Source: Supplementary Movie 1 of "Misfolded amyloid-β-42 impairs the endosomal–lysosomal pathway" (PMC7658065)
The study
The authors use fluorescent tags and live imaging in cultured primary rat hippocampal neurons to ask how prefibrillar oligomers of the Alzheimer's-associated peptide Aβ42 interact with cells and what they do to the endosomal–lysosomal pathway.

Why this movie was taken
It follows tagged oligomers on living neurons over many hours. Wild-type neurons, 10–14 days in vitro and grown on a layer of astrocytes, were given 10 µM Aβ42 oligomers tagged with Alexa Fluor 488 (green; this dye marks where the peptide is and is not used here as a pH reporter). Grey is the transmitted-light view of the cells. Single panel, confocal, 63× objective, 37 °C; the matching figure shows one 0.5 µm slice through the middle of the cell body, and the movie is probably the same. The printed clock runs from 01:00 h to 15:00 h; 43 frames imply about 20 min per frame (inferred). Scale bar 25 µm.

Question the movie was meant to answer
Where is the green Aβ42 signal relative to the neurons, and does its position or amount change over the hours of imaging?

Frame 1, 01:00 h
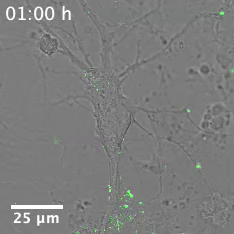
A mature hippocampal neuron lies at the centre, with a large granular cell body, a thick process that is probably its main dendrite, and several thinner branching neurites, in a culture grown on astrocytes. In neurons generally, the plasma membrane is constantly internalised. Endosomes formed in dendrites and axons mature as they travel, many of them toward the cell body, where degradative lysosomes are concentrated. The experiment asks what Aβ42 oligomers do when they meet this system: whether they stay on the surface, enter it, or build up because they resist degradation.

By 01:00 h the peptide has already associated with cells, and unevenly. Small, faint Aβ42 puncta sit over one end of the cell body, near the bases of the dendrites, while most of the soma carries little. Larger, brighter clusters flank the far part of the thick process and the cell material it runs into, which may belong to another cell or an astrocyte. A few isolated deposits sit on thin neurites, as if the oligomers favour particular sites, perhaps synaptic contacts, or arrive as clumps. Most cell-free areas show little signal. The somatic puncta could be early endocytic cargo, but without a membrane or endosome marker this frame cannot separate internalised from surface-bound peptide.

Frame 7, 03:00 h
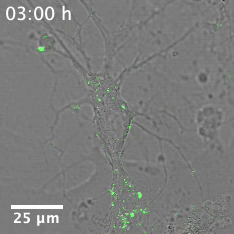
The neuron is gathering Aβ42 in its cell body. The few fine, faint specks near the dendrite bases have given way to brighter, larger puncta, and roughly twice as many can be made out in the soma as a whole; its summed signal rises several-fold, with much of the rise already present at 02:00 h. From about 02:00 h a clump sits at the shoulder of the soma and others appear near where a side neurite emerges, and by 03:00 h puncta line that margin. The paler oval that is probably the nucleus stays nearly free of signal. If this is a mid-soma slice, that pattern favours peptide in cytoplasmic vesicles, with small endosomes perhaps fusing or taking in more cargo; marginal puncta could still be surface-bound.

Meanwhile, compact deposits on distal neurites become faint and speckled, so those sites are not simply accumulating peptide. They may be dispersing, being internalised or leaving focus; 20-minute sampling cannot show transport to the soma. Puncta also multiply in the cell material around the thick process. The small rounded body by the upper dendrites acquires puncta from 01:40 h; the large clump beside it appears only at 03:00 h, suggesting an aggregate landed there rather than gradual uptake.

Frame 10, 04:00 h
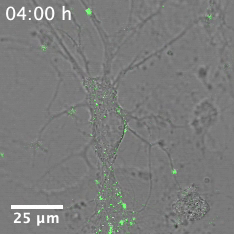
The neuron keeps its Aβ42 as discrete puncta rather than spreading it through the cytoplasm. The thick process now holds many scattered puncta along its length, while those in the soma look finer and more dispersed. The presumed nucleus remains mostly clear and the marginal row near the side neurite persists. This fits peptide held in mobile endosomes, but it does not show that vesicles are steadily enlarging.

Some neurite deposits look like durable attachment sites: the speckled deposit on the side branch brightens and becomes compact over the hour, and a faint site on an upper dendrite turns into a bright clump by 04:00 h. The clump by the rounded body fades instead. My earlier readings of dispersal and sudden landing are therefore weakened, since aggregates moving through focus could explain both.

The neurites remain mobile, one branch straightening and another bending. The neighbouring granular cell or cell remnant pulls in its ragged edge and rounds up, perhaps from detachment or injury; this cannot be attributed to Aβ42 without an untreated control.

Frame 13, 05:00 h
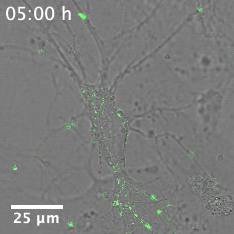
The neuron is reshaping its thick process while its Aβ42 travels with it. The lower soma and process base swing sideways, leaving a thin strand behind like a retraction fibre, and the broad, puncta-filled region farther out opens into narrower strands. By 05:00 h puncta form rows along these strands, so much of the peptide is probably attached to or inside the cell material. Cytoskeletal tension could drive this, but nearby branches and cell remnants also shift, so movement of the astrocyte layer may contribute.

In the soma, puncta remain discrete around the mostly clear presumed nucleus. The marginal row thins, without clear net accumulation.

The side-neurite deposit moves with its shifting branch, supporting firm attachment, yet becomes fainter and speckled again, probably partly through focus. The rounded granular neighbour meets a second granular body and becomes irregular again, so its earlier rounding was not a steady progression toward detachment.

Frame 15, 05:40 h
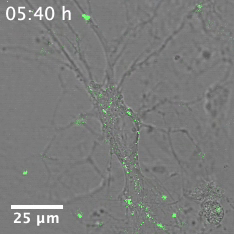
The neuron is being carried by its surroundings as much as it reshapes itself. Its soma and thick process shift sideways, and so do deposits and debris lying well away from them, while the distal upper dendrites barely move. This uneven displacement suggests that the astrocyte layer is pulling or flowing underneath, so my 05:00 h note probably credited the neuron with too much of the movement. The curved neurite beside the process becomes kinked and angular, consistent with changing tension.

Aβ42 travels with these structures and stays punctate. In the soma it still surrounds the mostly clear presumed nucleus and lines the side-neurite margin, with no clear net gain over 40 minutes. The side-branch deposit remains attached but diffuse.

The more compact granular cell rounds up again, and an Aβ42 patch, faint at 05:20 h, brightens within its outline. It may be taking up or binding peptide, as a phagocyte or a damaged cell could, but an aggregate above or below it would look similar.

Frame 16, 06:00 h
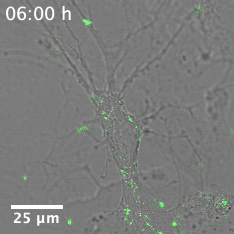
The granular cell beside the thick process changes most: the compact body moves several micrometres around its looser granular partner, ending alongside instead of below it. Its Aβ42 patch goes with it and stays within its outline. That weakens my idea of an unrelated aggregate above or below and favours peptide bound to or inside this cell. A motile phagocyte, probably microglial, or a dying cell dragged along by its neighbour would both fit.

The neuron, its upper dendrites and most isolated deposits shift together by about 2-3 µm, so this displacement is mostly drift of the field, not cell movement. One loose deposit slides an extra 5 µm sideways, as if poorly anchored or carried by an unseen cell.

Within the neuron, Aβ42 remains punctate around the clear presumed nucleus and along the process. Somatic puncta look somewhat sparser while the side-branch deposit brightens, but both lie within earlier fluctuations, so neither net uptake nor clearance is evident.

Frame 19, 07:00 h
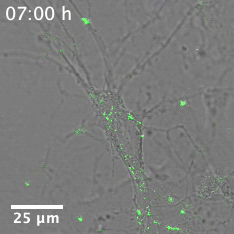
The neuron's cell body gains Aβ42 while its thick process is pulled sideways. The outer process and the deposits around it travel about 4-6 µm, while the soma top and upper dendrites barely move, so the underlying layer is probably still straining unevenly. Puncta follow the process, which supports attachment or internalisation.

In the soma, puncta brighten and cluster from 06:20 h. By 07:00 h their summed signal is about half as much again as at 06:00 h and above any earlier level, so this is more than recovery from the last dip. A chain takes shape above the still-clear presumed nucleus by 06:40 h with about twice its former signal, and the shoulder clump also strengthens, while the bright deposit on an upper dendrite stays level. That fits cargo gathering in perinuclear endosomes or lysosomes; a small focal gain may add to it, since the cell's texture also sharpens.

In the cell material beside the process, a bright streak at the far edge lengthens into a row by 07:00 h.

The compact granular cell loses its round outline by 06:20 h; its peptide patch breaks into specks and a single ragged mass remains. Membrane ruffling or disintegration could explain this, so "motile phagocyte" remains a guess. On a side neurite, a faint site becomes a bright cluster only at 07:00 h: an aggregate binding there or returning to focus, too sudden for gradual uptake.

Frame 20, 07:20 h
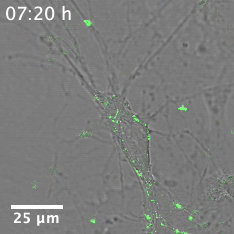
The culture layer is still straining unevenly, and the neuron is carried with it: the upper dendrites move only about 1-2 µm, the soma and process base about 3 µm, and the outer process with its neighbouring deposits about 5 µm. One loose deposit again outruns the rest, by about 6 µm.

Aβ42 rides with the neuron. The marginal row and the cluster at the process base keep nearly the same positions relative to the cell, so these are stable sites, such as slow-moving late endosomes or lysosomes, or surface-bound clumps. The chain above the clear presumed nucleus, which took shape over the preceding 40 minutes, persists and looks straighter, perhaps vesicles aligned on a microtubule, but 20-minute sampling cannot show fusion or transport. After the rise of the previous hour, no further net gain is clear.

The bright deposit beside the side neurite moves about 2 µm away from it, weakening the idea that the aggregate had bound firmly there. The arched neurite from the soma margin now shows a gap, which could be breakage but is more likely a segment leaving focus.

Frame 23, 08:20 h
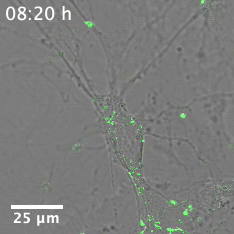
The neuron still sequesters its Aβ42 in discrete puncta around a mostly clear presumed nucleus, with no convincing net gain over this hour. The chain above the nucleus keeps its place throughout and at 08:00 h resolves as two short limbs meeting at an angle, so it is probably a stable cluster of endosomes or lysosomes rather than vesicles caught passing along a microtubule, though an elongated surface aggregate is possible. The marginal row is less stable: it breaks into smaller, separated puncta by 08:20 h, within its earlier fluctuations.

The flat cell material beside the thick process gains more than the soma. Puncta multiply there from 07:40 h, and by 08:20 h the row at its far edge is about 17 µm long and clearly brighter than at 07:00 h. Peptide is probably collecting in or on that cell, although focus may contribute.

The arched neurite is continuous again from 07:40 h, so the earlier gap was loss of focus, not breakage.

The soma and process base move about 3-4 µm sideways, while the upper dendrites stay nearly anchored and deposits on the side-branch flank travel about 6-9 µm, so the supporting layer is still straining unevenly. The deposit near the side neurite becomes compact and shifts with it, suggesting shared support. At the far upper dendrite, a speckled site brightens only at 08:20 h, through new binding or refocusing.

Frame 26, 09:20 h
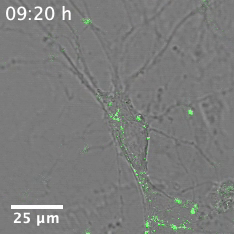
The neuron keeps its Aβ42 in a few lasting sites. The angled chain above the presumed nucleus holds its place at about the same brightness, the clump at the shoulder of the soma margin becomes more compact from 08:40 h, and one punctum below it persists as the rest of the row thins. Late endosomes and lysosomes clustered around the still-clear nucleus would fit, as would a small focal change for the compaction; total soma signal has not clearly risen.

The far upper dendrite site fades at 08:40 h, returns at 09:00 h and fades again, so its brightening at 08:20 h was probably refocusing rather than new binding.

The soma moves about 3 µm while the upper deposit moves 1-2 µm the other way, so strain continues. The side neurite straightens as though pulled taut.

The ragged granular cell moves several micrometres farther from the process and by 09:20 h has a rounder part again, with peptide speckling within it. Its repeated changes argue against simple one-way disintegration, but do not identify it.

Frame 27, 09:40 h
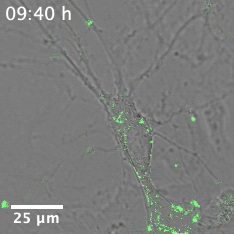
The neuron still holds its Aβ42 in discrete puncta packed around a peptide-poor nucleus. The presumed nucleus is now more sharply outlined, with puncta ringing both flanks while its interior stays nearly empty. This strengthens the case for peptide in perinuclear endosomes or lysosomes, though the sharper outline suggests a slight focal change, so it is not evidence of uptake. The chain, shoulder clump and marginal punctum keep their places relative to the soma.

The soma and upper dendrites shift the same way by about 2 µm, mostly field drift. The side neurite's bend and tip swing farther, about 6-8 µm, toward the outer process, consistent with uneven pulling by the supporting layer.

The outer clumps change most: one broadens, and a separate bright clump now lies apart from the former pair. Aggregates may be breaking up, gathering or entering focus. A small deposit also appears in the open area beside the soma, without visible attachment to a neurite.

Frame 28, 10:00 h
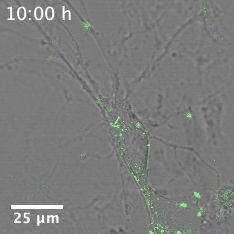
The neuron is being stretched between parts of the culture moving in different directions. Its soma shifts about 3 µm toward the process base, partly with field drift, while the side neurite's bend and tip move about 3-4 µm largely the opposite way and the neurite kinks more sharply. The nearby bright deposit moves with the neurite, supporting a shared substrate. The outer clumps travel 2-4 µm in roughly that direction too, and one becomes a compact spindle at the end of a now-curved strand from the process, as if attached to it and drawn out under tension.

In the soma, Aβ42 stays punctate around a peptide-poor presumed nucleus. The two angled limbs of the chain, already separable at 08:00 h, sharpen a little while the shoulder clump becomes more diffuse, so a slight focal change is likelier than net uptake. The limbs' straightness could reflect tightly packed vesicles or a surface aggregate. The small deposit beside the soma has gone, so it was probably loose or briefly in focus.

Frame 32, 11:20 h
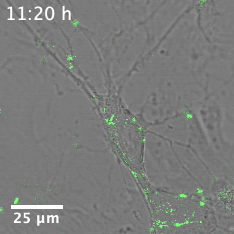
The flat cell region beside the thick process again shows many discrete Aβ42 puncta, especially from 11:00 h, after looking sparse at 10:00 h; the bright row along its far edge, present in the earlier hours, lies fully in view at 11:20 h because the region has shifted. So much of the fuller appearance is a return to view or focus, and fresh uptake into vesicles is unproven. In the soma, puncta still flank a peptide-poor presumed nucleus, and the angled pair of limbs above it persists through every frame, consistent with a durable endosome or lysosome cluster or a surface aggregate. Somatic signal dips at 11:00 h and mostly recovers, without net gain.

A middle upper dendrite acquires two adjacent bright clumps at 11:00 h that stay at 11:20 h, suggesting aggregate attachment, or a deposit entering focus. On the side of the thick process away from the flat cell, a second clump appears at 11:00 h, well away from visible neurites, while the one seen near there at 10:40 h has probably drifted out of view; both may be loose or carried by an unseen cell.

The culture layer still strains unevenly: the outer clumps move about 4-5 µm toward the soma's level, and two draw closer. A side-neurite branch now visibly reaches one clump, suggesting a physical contact.

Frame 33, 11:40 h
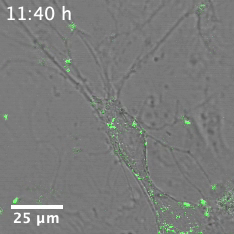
The neuron is being stretched again, because the layer beneath its outer process now pulls the opposite way. The soma, upper dendrites and middle-dendrite deposits shift only about 2 µm, but the outer clumps travel about 5 µm away from the soma, undoing much of their recent approach, so the support strains back and forth. The strand from the process to the nearest clump is drawn along with it.

The two new middle-dendrite clumps persist and move with their dendrite, favouring attachment over a passing deposit. The side neurite's tip shifts about 4 µm, and its faint speckling becomes a compact Aβ42 clump, through aggregate capture or refocusing; 20 minutes seems short for slow local uptake.

In the soma, puncta still flank a peptide-poor presumed nucleus, and the angled limbs keep their place, with no clear gain. Part of the puncta-rich flat cell region slides out of view, so fewer visible puncta there do not show clearance. The clump level with the thick process stays put, while a different one comes fully into view far to the side at the soma's level, about 4 µm inward from where only a trace lay at 11:20 h; it may be loose or cell-borne.

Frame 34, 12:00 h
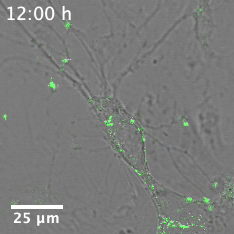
The neuron still keeps its Aβ42 in long-lived clusters: the angled limbs above the presumed nucleus and the puncta along the side margin hold their places. Specks along the opposite flank look sparser, but within earlier fluctuations, so this shows neither degradation nor export.

The support keeps stretching the process sideways. The soma, upper dendrites and outer clumps all shift toward the dendritic end of the field, the clumps by nearly 3 µm in total, but sideways they part: the soma goes about 1-2 µm one way and the clumps about 1-2 µm the other. The strand joining the first two clumps now looks straight, as if taut. The flat cell's puncta-rich band slides back into view with the clumps, so its fuller appearance is not new uptake.

A compact aggregate about 4 µm across appears beside the thick upper dendrite without visible contact. It more likely settled, was carried in or entered focus than grew from local uptake. The side-neurite tip's clump becomes diffuse within a faint rounded outline, weakening my suggestion of aggregate capture. The lateral clump at the soma's level has stopped moving inward, and the one level with the thick process has faded to specks.

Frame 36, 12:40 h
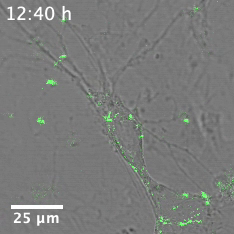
The neuron keeps its Aβ42 where it was, while stretching of the culture eases. Soma, upper dendrites and outer clumps all shift together by about 2-3 µm, mostly field drift, so the outer process gains little new strain. The angled limbs and shoulder clump persist, and fine puncta line one flank of the peptide-poor presumed nucleus while those on the opposite margin and process base look sparser. That fits vesicles being redistributed or shifting in focus, not net uptake.

The granular cell and the rounded, peptide-bearing body at the side neurite's tip come together, nearly touching at 12:20 h and forming one speckled mass at 12:40 h. Contact, engulfment or overlap could all explain this. If the body belongs to that cell, the tip's peptide was probably not the neuron's own.

The flat cell's puncta now partly outline a pale oval, perhaps another nucleus. A compact aggregate appears away from visible neurites only at 12:40 h, too abruptly for local uptake, while the far lateral clump resumes its inward drift and fades.

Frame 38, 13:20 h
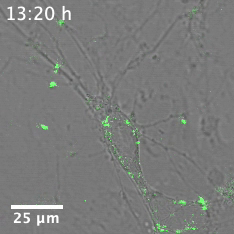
The neuron keeps its Aβ42 in a stable set of sites. The angled limbs, shoulder clump and marginal punctum move with the soma, and fine puncta still line both flanks of a clearly peptide-poor presumed nucleus. More specks show below it and at the process base at 13:20 h, which fits redistributing vesicles or a focal shift better than net uptake.

The soma shifts about 2-3 µm, mostly as drift after 13:00 h. The two middle-dendrite clumps outrun it by roughly 2 µm and draw together. They may be sliding along the dendrite or following local strain, so their attachment looks less rigid. A thin neurite beside the thick process bows several micrometres away by 13:20 h, probably through a changing pull from the support, though it may also be a different neurite entering focus.

The rounded body near the side neurite's tip is again a distinct, largely peptide-free outline beside the speckled granular cell. My "one speckled mass" therefore probably reflected contact or overlap, not engulfment. The aggregate that appeared at 12:40 h persists and moves toward the soma.

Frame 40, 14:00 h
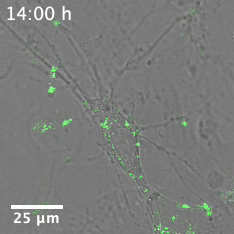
A thin glial cell may hold part of the Aβ42 seen in apparently open areas. The compact aggregate beside the soma fades to specks at 13:40 h, and by 14:00 h a patch of fine puncta about 10 µm wide lies there, under a faint curved boundary, with a new bright clump on its soma-facing side. Vesicles in a thin glial cell coming into focus would fit, as would a dispersing aggregate. My 12:40 h description of an isolated aggregate may have missed a low-contrast cell.

The neuron keeps its angled limbs, shoulder clump and marginal punctum, with fine puncta flanking the peptide-poor presumed nucleus and no clear net gain.

The support stretches again: the soma moves about 1 µm, the outer clumps 2–4 µm away from it. The middle-dendrite clumps and nearby free aggregate move 2–3 µm together, suggesting shared support, and a few specks now lie in the gap between them as their combined signal rises by about a fifth. In the flat cell, the cluster over the pale oval brightens again from 13:40 h at the spot where it lay between 12:20 and 13:00 h, so it is a recurring site, probably passing through focus. Peptide lying above or below the oval could explain it without ruling out a nucleus.

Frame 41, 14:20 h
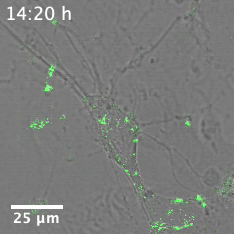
The culture layer reverses its pull again, and the neuron's outer process recoils toward the soma. The soma shifts about 2 µm and the process base about 3 µm, while the outer clumps travel about 4-5 µm in the same direction, recovering much of the stretch of the previous interval. The side-neurite branch reaching the farthest clump changes from nearly straight to curved, as expected if shortening the distance leaves it slack.

In the flat cell, the row of Aβ42 puncta bordering the far side of the pale oval slides back fully into view. It keeps the same distance from the outer clumps as it has for hours, so it is a lasting arrangement, compatible with perinuclear vesicles if the oval is a nucleus, and not evidence of fresh uptake.

Beside the soma, the patch of fine puncta persists and looks denser, but its bright neighbouring clump fades to specks. That fits cell-held peptide in the patch and a looser or defocused clump. The middle-dendrite clumps and the free aggregate below them both brighten and the gap between them narrows. The neuron's angled limbs, shoulder clump and marginal punctum persist around the peptide-poor presumed nucleus, without clear gain.

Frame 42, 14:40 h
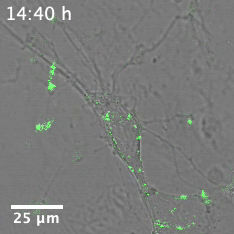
Aβ42 is now building up outside the neuron's soma. The middle-dendrite clumps and the free aggregate below them, separate at 14:00 h, are joined by puncta into one column, with about a third more signal than then. The patch beside the soma shortens and gains a compact bright clump at its end farther from the neuron. Peptide aggregating or settling there, or collecting along a thin glial cell, could do this; focus may also contribute, so my "cell-held" reading is less secure.

The neuron's stretch eases further as the support carries most of it in one direction. Its soma and the outer clumps move nearly together, by about 2-3 µm, while the far end of an upper dendrite stays almost fixed. That dendrite changes from nearly straight to bowed and kinked, as if its ends had been brought closer and left it slack.

Aβ42 inside the soma outline moves with the neuron. The angled limbs, shoulder clump and marginal punctum persist, and puncta still line both flanks of the peptide-poor presumed nucleus. The small group where the side neurite leaves the soma thins, within earlier fluctuations, so neither uptake nor clearance is evident. In the flat cell, the perinuclear arc persists, though specks over the pale oval fade.

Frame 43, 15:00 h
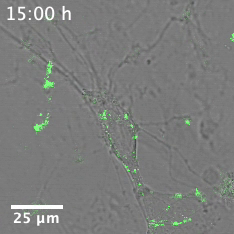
The neuron ends the movie with its Aβ42 still in discrete, long-lived clusters. The limbs, shoulder clump and marginal punctum persist, with fine puncta flanking the peptide-poor presumed nucleus. Somatic signal rose until about 07:00 h and has since stayed roughly level, with no sustained clearance. This fits poorly degraded peptide retained in endosomes or lysosomes, or uptake balanced by loss, but no marker here proves internalisation.

Outside the soma, peptide is still increasing. The column by the upper dendrites brightens again and now carries nearly twice its 13:20 h signal, while the soma does not brighten and the outer clumps lose signal, so this is a local gain, whether by aggregation, arrival of peptide or focus at that level. The patch beside the soma lags behind the shifting culture and becomes an arc curving toward the column, with a faint speck between them. Both may lie along an unseen thin glial edge, though the patch's lag weakens the case for rigid shared support.

Most of the culture shifts the same way, the soma by about 1.5 µm and its process base and outer clumps by nearly 3 µm, so much of this is drift. The flat cell keeps its peptide arc beside the pale oval. The granular cell shows a broader, densely speckled body, partly because more of it enters view, so this is not clear uptake.

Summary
Neurons continually internalise membrane, and cargo from axons and dendrites travels to the soma, where degradative compartments are concentrated (PMC8506004). Here, Aβ42 was already on or in cells at 01:00 h: a few fine specks at the dendritic end of the soma and brighter clusters around the outer process. By 03:00 h the soma held more, larger puncta, including a row along its side margin, and puncta then spread around the presumed nucleus and into the process base. Somatic signal rose several-fold by 03:00 h and about doubled again by 07:00 h, with a marked step between 06:00 and 07:00 h; after that it stayed roughly level to 15:00 h. A clump at the soma's shoulder persisted from 02:00 h, and a chain above the nucleus, taking shape by 06:40 h and resolving into two angled limbs by 08:00 h, lasted to the end. A flat neighbouring cell gained a row of puncta between about 07:00 and 08:20 h and kept it. Large aggregates appeared near the upper dendrites from 11:00 h and joined into a brightening column by 14:40 h. Meanwhile, uneven strain, probably in the astrocyte layer, repeatedly stretched and slackened the neuron.

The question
Largely answered for position, partly for amount. Aβ42 is punctate, over the soma, thick process and neurites, on neighbouring cells, and in aggregates without visible cell contact. In the soma it shifts from sparse specks near the dendrites to clusters along the margin and around a peptide-poor nucleus, and that layout then lasts for hours. Somatic signal rises until about 07:00 h, then reaches a plateau, while peptide outside the soma still increases late. The empty nucleus and puncta moving with the cell favour peptide in cytoplasmic vesicles. In other cultured hippocampal neurons, labelled Aβ42, added as monomer for 24 h, collected in somatic vesicles that mostly overlapped a lysosome dye, although strong signal also sat on the surface (PMC8123703). Without membrane or lysosome markers, this movie cannot prove internalisation or name the compartment. The cell's texture sharpened as the signal rose, so focus may inflate the gain, and one field without an untreated control limits it further.

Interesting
The limbs above the nucleus lasted more than eight hours and the shoulder clump about thirteen, each staying in place on a moving cell. They could be clustered, poorly degrading lysosomes or surface aggregates. Persistence is well supported; identity is uncertain. LAMP1 labelling, a cathepsin activity probe, z-stacks and quenching of surface Alexa 488 would separate these.

The column by the upper dendrites nearly doubled its signal from 13:20 to 15:00 h, and the patch beside the soma also brightened, while the soma stayed level. Peptide may be aggregating outside cells or collecting along a thin, unseen glial edge. The local increase is clear; true growth is moderately likely, because focus at that level may have changed. An astrocyte membrane marker, an amyloid dye, z-stacks and cell-free wells with the same oligomers would test this.

The flat cell's row kept nearly the same distance from neighbouring clumps for hours, as peptide stored in or on one cell would. In neuron-glia co-cultures, astrocytes engulf Aβ42 protofibrils and store rather than degrade them (PMC4865996), so an astrocyte is plausible. The granular cell, which repeatedly rounded and spread while carrying peptide, could instead be a phagocyte or a dying cell binding it; I am unsure which. GFAP and Iba1 stains, a live death dye and untreated controls would decide.

